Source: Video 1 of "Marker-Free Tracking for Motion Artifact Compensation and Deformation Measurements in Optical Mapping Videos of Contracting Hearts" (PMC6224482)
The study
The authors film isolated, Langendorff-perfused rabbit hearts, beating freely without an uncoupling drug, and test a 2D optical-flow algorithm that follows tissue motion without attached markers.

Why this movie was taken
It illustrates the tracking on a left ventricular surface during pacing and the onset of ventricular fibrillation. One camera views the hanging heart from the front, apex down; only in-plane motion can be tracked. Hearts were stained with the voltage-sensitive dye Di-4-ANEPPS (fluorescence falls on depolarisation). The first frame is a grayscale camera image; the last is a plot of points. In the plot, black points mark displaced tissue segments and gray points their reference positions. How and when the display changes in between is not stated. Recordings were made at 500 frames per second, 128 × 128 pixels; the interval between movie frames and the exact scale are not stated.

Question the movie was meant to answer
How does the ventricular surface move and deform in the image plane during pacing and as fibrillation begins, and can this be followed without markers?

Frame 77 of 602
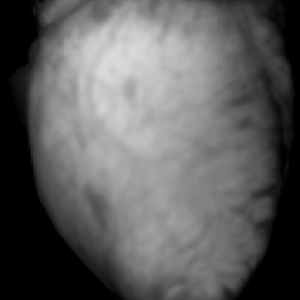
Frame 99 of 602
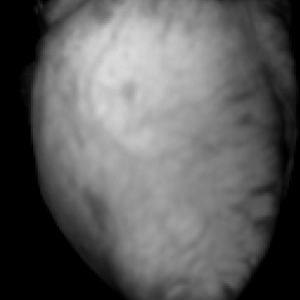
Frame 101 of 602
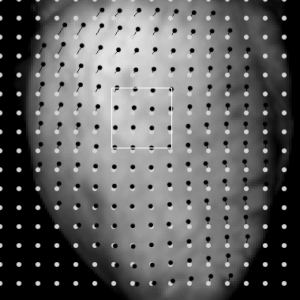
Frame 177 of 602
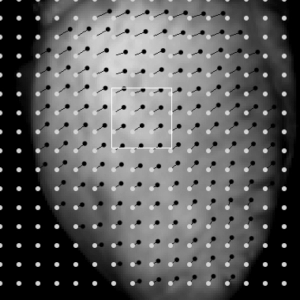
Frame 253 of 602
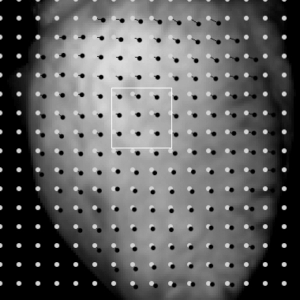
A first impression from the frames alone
A slow fourth wave meets one late-recovering region, and order is lost there. Seen: after the early third activation (163-167), the base of the darker flank is still dim at 177 while the apex and brighter flank have brightened. The fourth activation starts at about 179 and takes at least 8 frames to spread, where earlier ones took two to four. By 193-197 the two flanks are in opposite electrical states, and by 207-209 the relation is reversed. Known: a premature wave can block or slow at refractory tissue and then re-enter. Inference: the break of rhythm starts at this recovery gradient. No full circuit is seen, and the hidden side could hold the real break site.

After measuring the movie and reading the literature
Slow fourth heart wave meets late-recovering base
In one film of one rabbit heart tipping into fibrillation, the fourth wave spreads slowly and reaches the late-recovering base last, and the next wave leaves the middle of that base unexcited, though the cause of this was not tested.

This is one onset in one heart, so nothing here generalises. The tests that would settle the cause (ratiometric signal, panoramic view, stimulus timing, varied coupling) cannot be run on this film.

The dotted section replays the plain one at half speed, so one hundred time points can be rebuilt. I followed the tissue by optical flow; it predicts the authors' own displaced dots to about one pixel at 12 of 12 times tested. Comparison with Video 2 and the paper's action potential duration suggests about 20 ms per point, an inference.

Three orderly waves climb from apex to base. The fourth takes 3.6 time points to cross the surface, against 0.9, 1.1 and 1.8. When it starts, the base is still depolarised while the left flank and apex have largely recovered. About two thirds of the right-base dimming comes from tissue sliding into weaker light; fixed pixels do not show it at all. A smaller base delay survives correction and leave-one-out testing. The base-late pattern also follows waves 1 and 2, so prematurity stretches an existing sequence.

The observation holds. The interpretation needs two changes. First, the fourth wave does not visibly break at the base: it arrives there last and covers 94-98% of the surface. The opposite flanks at 193-197 belong to a fifth wave that enters at lower right.

Second, the failure of that fifth wave is narrower than my own first test suggested. A fall threshold is biased against tissue that is still depolarised. Asking instead whether tissue goes on brightening, 87-96% of middle-base pixels do, with or without brightness correction, against 0-18% of the lower part. The right base is different: about half activates, late. The left base and mid-left flank had already recovered and still were mostly bright until about t51-53, which late recovery does not explain. 

So the first reader chose a fair region, one wave early, and the recovery gradient accounts for the middle base only. Cause, a full circuit, and whether the fifth wave is a stimulus or re-entry are untested. The back of the heart is unseen.

The paper does not analyse this transition in the text or in Figures 1, 4-7, 9 and 10. The two-step scheme was simulated in PMC1261529, and block at fibrillation onset under pacing was mapped in PMC6516663. What is left is one example in a contracting heart.

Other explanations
1. Motion or illumination artefact. For: displacement explains about two thirds of the right-base dimming at t39; fixed pixels disagree at right base; recovery above 100% on the left. Against: dots confirm tracking; middle-base failure survives with and without brightness correction. About 15% as the full explanation.
2. The break is already at wave 4, as the title implies. For: a phase singularity near the right edge and lower border of the base at t41-46. Against: wave 4 activates 94-98% of the surface. About 15%.
3. Slow conduction of wave 5 into the base instead of block. For: right base activates late, t48-49. Against: middle base brightens throughout. About 20%.
4. Wave 5 is re-entry, not a stimulus. For: base tissue is still depolarised when it appears. Against: it starts at lower right like waves 3 and 4, at a shorter interval. Undecided, 35%.
5. Hidden-side or intramural break. For: one face seen; the base is re-excited at t51-52 from the upper edge. Cannot be excluded, about 50%.
6. Discordant alternans. Too few beats at constant rate to test.

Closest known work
Nearest: PMC1261529 (opened in part): simulated S1-S2-S3 from one site; a premature beat creates regional recovery differences and the next is blocked in the late region, giving wavebreak and re-entry. Same two-step scheme; differs in being a 2D simulation with imposed regions and no motion.
PMC6516663 (opened in part): optical mapping of isolated hearts under faster pacing; fibrillation at 132.5 ± 16 ms with a line of unidirectional block where conduction is slow and alternans largest; onset captured in 3 of 5 animals. Same kind of event; linked there to alternans.
PMC12048301 (opened in part): drug-made repolarisation heterogeneity in pig; triggers at steep repolarisation-time borders. Spontaneous and drug-made, unlike here.
PMC7264405 (opened in part): same field of work, beating rabbit hearts, rapid pacing induces fibrillation; passages read do not map the onset.
PMC12288923 (abstract only): apicobasal repolarisation gradient and vulnerability in humans.
Left as new: only a single example in a freely contracting, uncoupler-free heart.

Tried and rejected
Recovery from fixed pixels: rejected because tissue moves over brightness gradients. First dot validation, +/-12 px window on a 19 px grid: ambiguous, replaced. Whole-base block of wave 5: withdrawn after a check showed a floor effect in the threshold and 45-52% activation of the right base by t49; kept for the middle base only. Late recovery as the reason the left base and mid-left stay unexcited: rejected, they had recovered. The vertical border at t47-50 as the block line: its shape changes with brightness correction. A full re-entrant circuit: phase maps too unstable at ~20 ms and near edges. Video 2 as a repeat: single wave. A check returned no output and is not used.

